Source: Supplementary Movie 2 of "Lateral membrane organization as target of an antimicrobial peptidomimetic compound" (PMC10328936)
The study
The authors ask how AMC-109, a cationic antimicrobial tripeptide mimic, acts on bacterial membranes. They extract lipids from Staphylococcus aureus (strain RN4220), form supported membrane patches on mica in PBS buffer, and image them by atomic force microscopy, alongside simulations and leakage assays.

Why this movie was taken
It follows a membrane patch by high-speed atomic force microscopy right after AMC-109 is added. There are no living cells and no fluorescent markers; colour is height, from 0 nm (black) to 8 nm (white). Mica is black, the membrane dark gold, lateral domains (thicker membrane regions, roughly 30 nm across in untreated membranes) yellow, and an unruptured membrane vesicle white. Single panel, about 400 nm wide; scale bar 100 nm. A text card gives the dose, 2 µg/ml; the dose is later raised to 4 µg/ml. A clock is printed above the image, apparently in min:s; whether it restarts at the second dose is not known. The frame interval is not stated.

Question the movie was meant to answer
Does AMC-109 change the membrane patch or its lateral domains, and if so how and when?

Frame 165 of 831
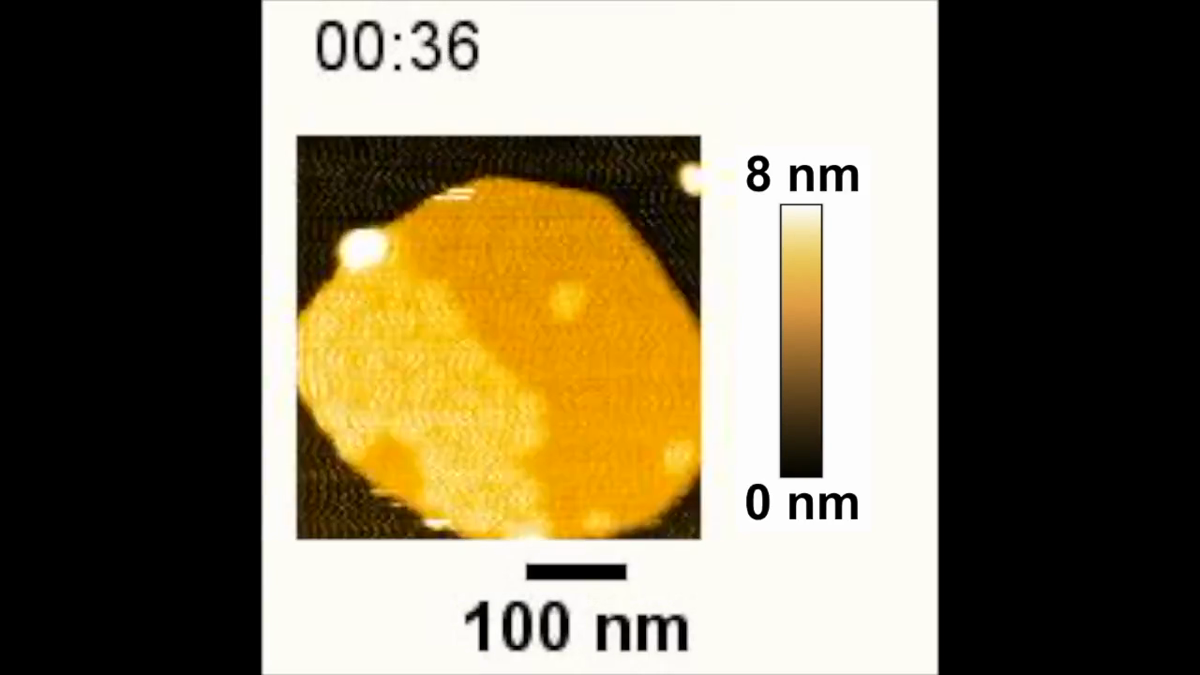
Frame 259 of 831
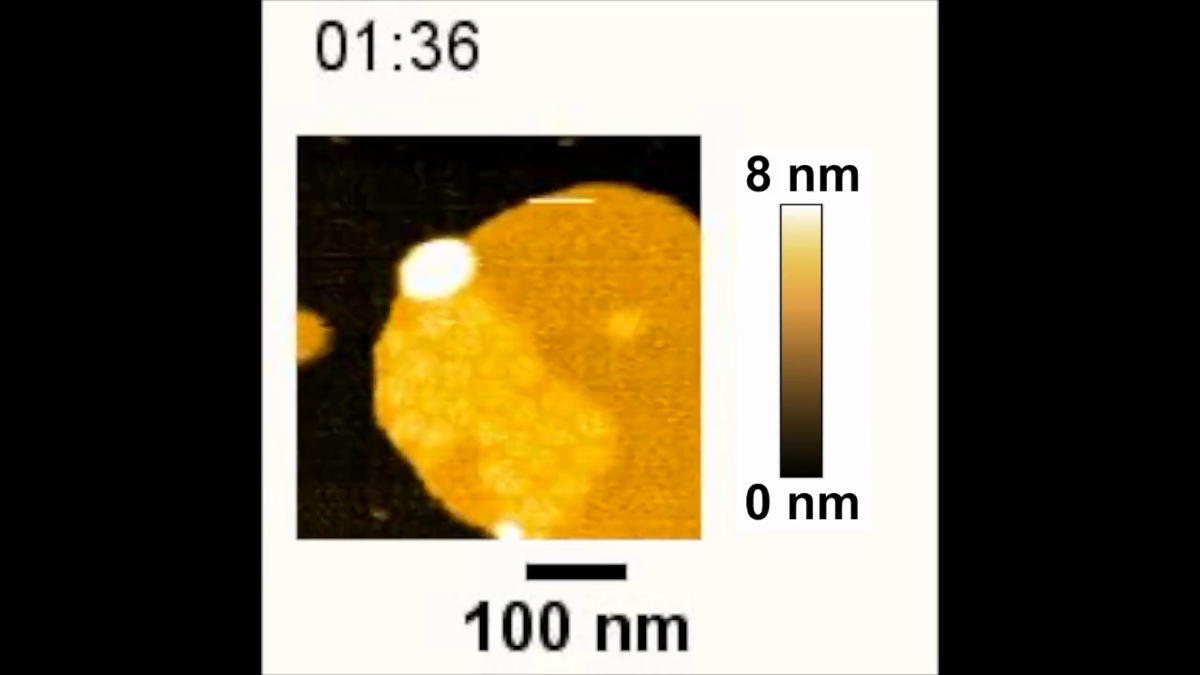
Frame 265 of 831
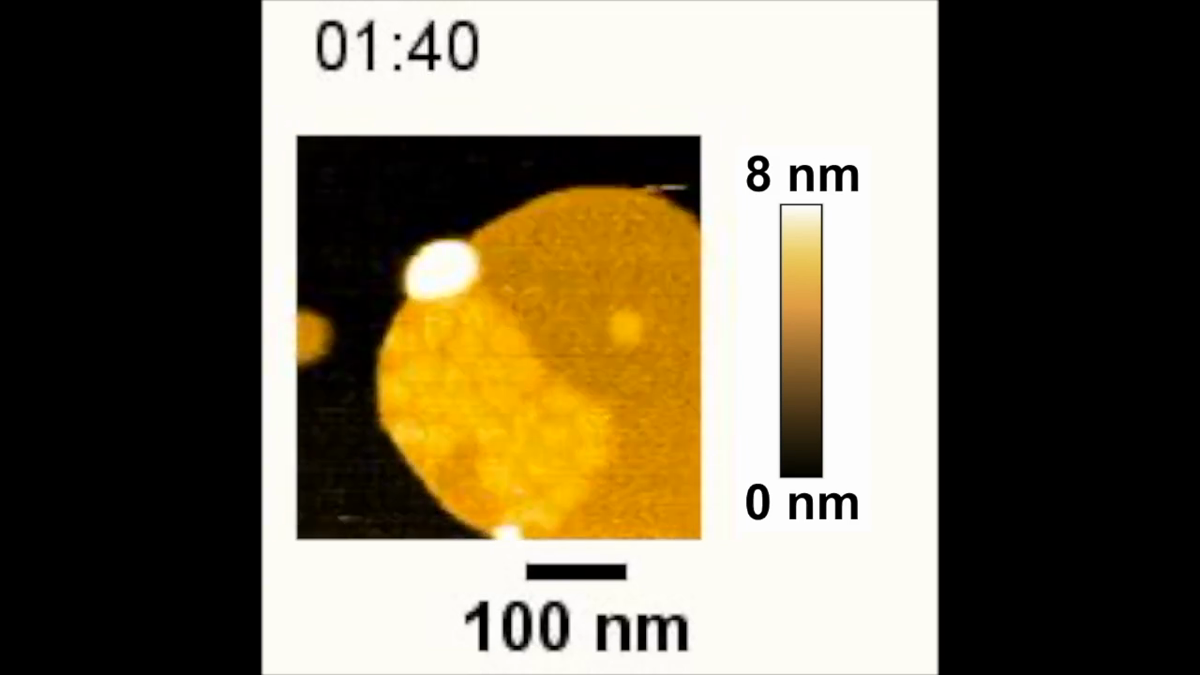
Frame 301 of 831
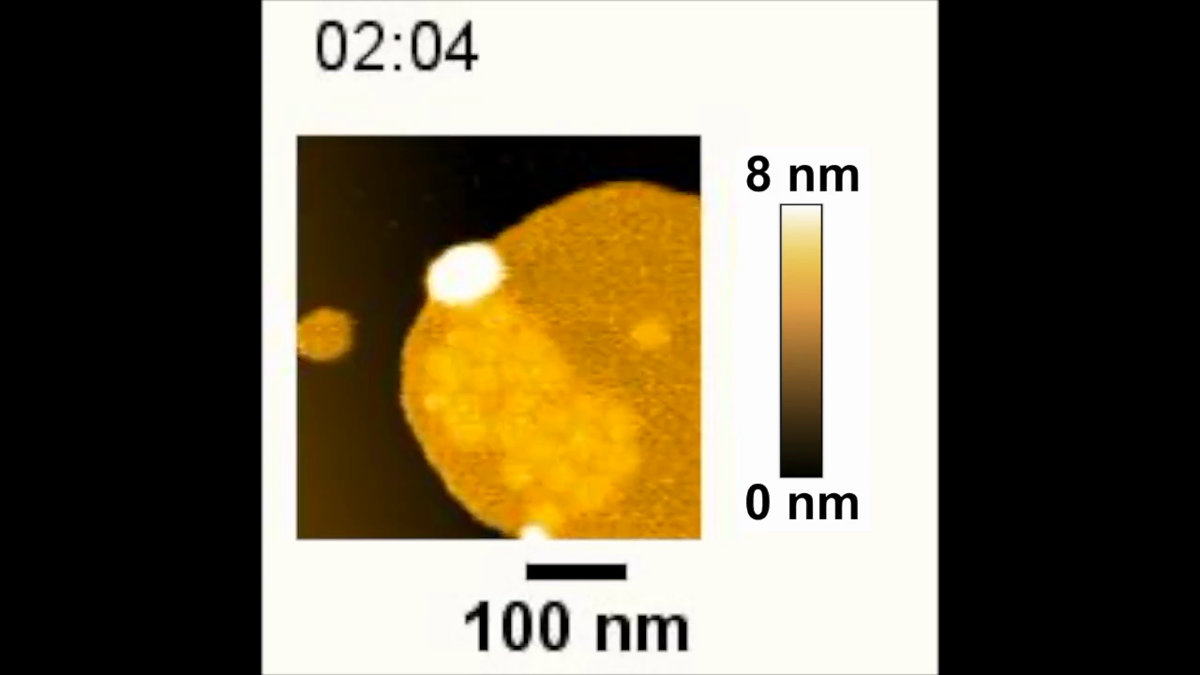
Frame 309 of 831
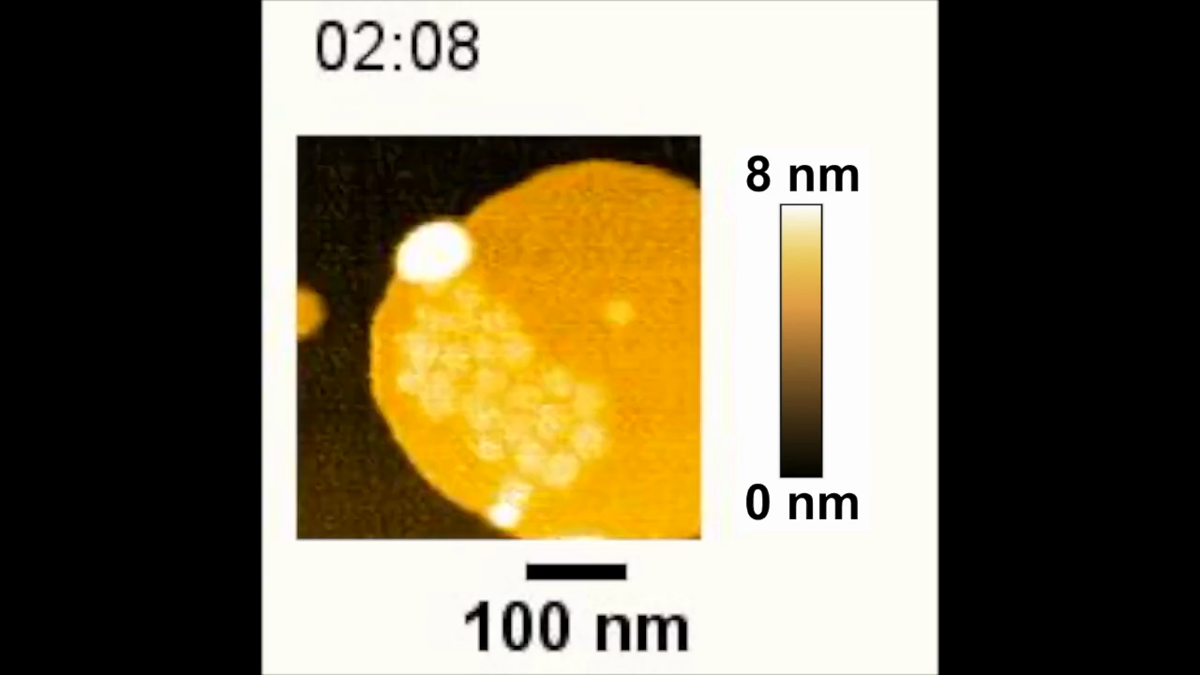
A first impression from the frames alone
A lone 30 nm domain stays locked in place for over a minute in a supposedly fluid bilayer. Seen: in the sampled scans from 00:52 to 02:08, the isolated island keeps the same offset from the rim vesicle to within a few nanometres, although the whole field shifts. The late islands also nearly keep their mutual spacing (frames 615-831) while the rim moves tens of nanometres. Known: a freely diffusing nanodomain in a fluid supported bilayer should wander far more than this in a minute, and the earlier notes say untreated domains drift. Inference: treated domains may be pinned to mica through bound cationic drug, or the thinner phase may be very viscous. The notes treat the island's position only as a landmark and do not ask why it is fixed.

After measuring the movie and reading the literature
One domain stays put in drug-treated membrane
In one movie of a bacterial-lipid membrane treated with AMC-109, a single isolated 30-nanometre domain stayed in place to within a few nanometres for over a minute before it dissolved, although comparable domains in untreated membranes wander; whether the drug or a pre-existing defect held it is untested.

What cannot be tested comes first. This patch was never filmed before the drug, the untreated movies last 17 s and about 5 s, and no lipid diffusion or drug position was measured. The cause of what follows is therefore open.

What is seen is clear. One of one isolated domain that can be followed for over a minute stays still. It is about 30 nm wide and lies in the thin membrane away from the raft. From 52 to 130 s its offset from the rim vesicle has an SD of 2.9 nm in x and 2.4 nm in y over 38 scans, while the field drifts 66 nm; its mean-square displacement stays near 26-36 nm² from 10 to 70 s. A separate disc on the mica agrees in x (SD 2.2 nm); its y offset drifts by about 10 nm, mostly shared with the vesicle.

Untreated domains move. The one domain marked by the authors in Movie 1 reaches about 2400 nm² in 12 s, and domains in Movie 6 change places between half-second scans. Extrapolated freely, such a domain would wander about 100 nm in 70 s.

Several results limit the claim. Before 50 s the island's offsets change by 10-17 nm, also against a second island, so it may have moved then. Another island is gone within one scan. Two small specks in Movie 6 are fixed with and without benzalkonium, so a defect can pin something in this system. The raft's texture decays to control level by 60 s and does not support a lasting lock.

The late remnants are one pair. Their separation rises from about 74 to 80 nm while the rim distance goes from 105 to 140 nm. This hints that the membrane spreads past them, but they shrink, and the vesicle shifts 15-20 nm relative to one of them. It does not decide between pinning to mica and a stiff film.

The source paper reports mobile untreated domains and their accumulation and dissolution under AMC-109; its Fig. 2b shows the island in place without comment. It reports slowing for melittin and ethanol. A 2024 paper from the same group reports slowing and complete halt under N-alkylamide 3d and attributes slowing to AMC-109 as well. What is left as new is a measurement on one domain. I rate drug-related slowing at about 60% and a pre-existing defect at about 25%.

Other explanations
(1) Pre-existing mica or membrane defect holding this island, about 25%. For: 2 of 2 specks in Movie 6 stay about 150 nm apart before and after BAK (averaged images read by eye); no pre-drug view here. Against: specks are smaller and brighter; the island has ordinary domain size and dissolves. (2) Mechanism within slowing, untested: mica pinning versus a stiff or viscous film. For pinning: one late pair separates by about 7% while the rim distance grows 33%. Against: rim growth can be local, the islands shrink and change shape, and the vesicle shifts 15-20 nm relative to one island. For stiffening: modulus rises from ~7 to ~17 MPa at 1 µg/ml. I do not choose. (3) Caging by neighbours: unlikely for the lone island, possible for the raft. (4) Registration or display artefact, <5%: two landmarks agree in x while the field moves 66 nm. (5) Untreated domains also stall over longer times, about 10%: controls too short to exclude.

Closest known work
PMC11440642 (opened, keyword passages): same group, S. aureus lipids on mica, N-alkylamide 3d slows domains and causes 'their complete halt (Figure 2f)' before dissolution; it says 'similarly to AMC-109' the agent slows and dissolves domains. Same: slowing or halt before dissolution. Left as new: only a nanometre measurement of one domain under AMC-109 against landmarks. PMC10328936 (source, opened): mobility and accumulation, no measured arrest in parts read. PMC5449048, PMC10178265, PMC7725780: abstracts only; substrate effects on bilayer fluidity, domains localised by graphene oxide, daptomycin under HS-AFM.

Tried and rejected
First automatic dot track in Movie 1 gave about 9000 nm² at 0.3 s (wrong object); redone. Automatic tracking of BAK specks jumped by 10-20 px, probably to passing domains; replaced by averaged images read by eye, a weaker test. Peak matching of raft domains: residual about 6 nm, uninformative with a 12 px limit, and only 16-30 of 32-39 peaks matched. Raft texture as evidence of lasting arrest: rejected, it falls to control level by 60 s. Vesicle as landmark before 50 s and after about 300 s: unreliable, it grows then shrinks.

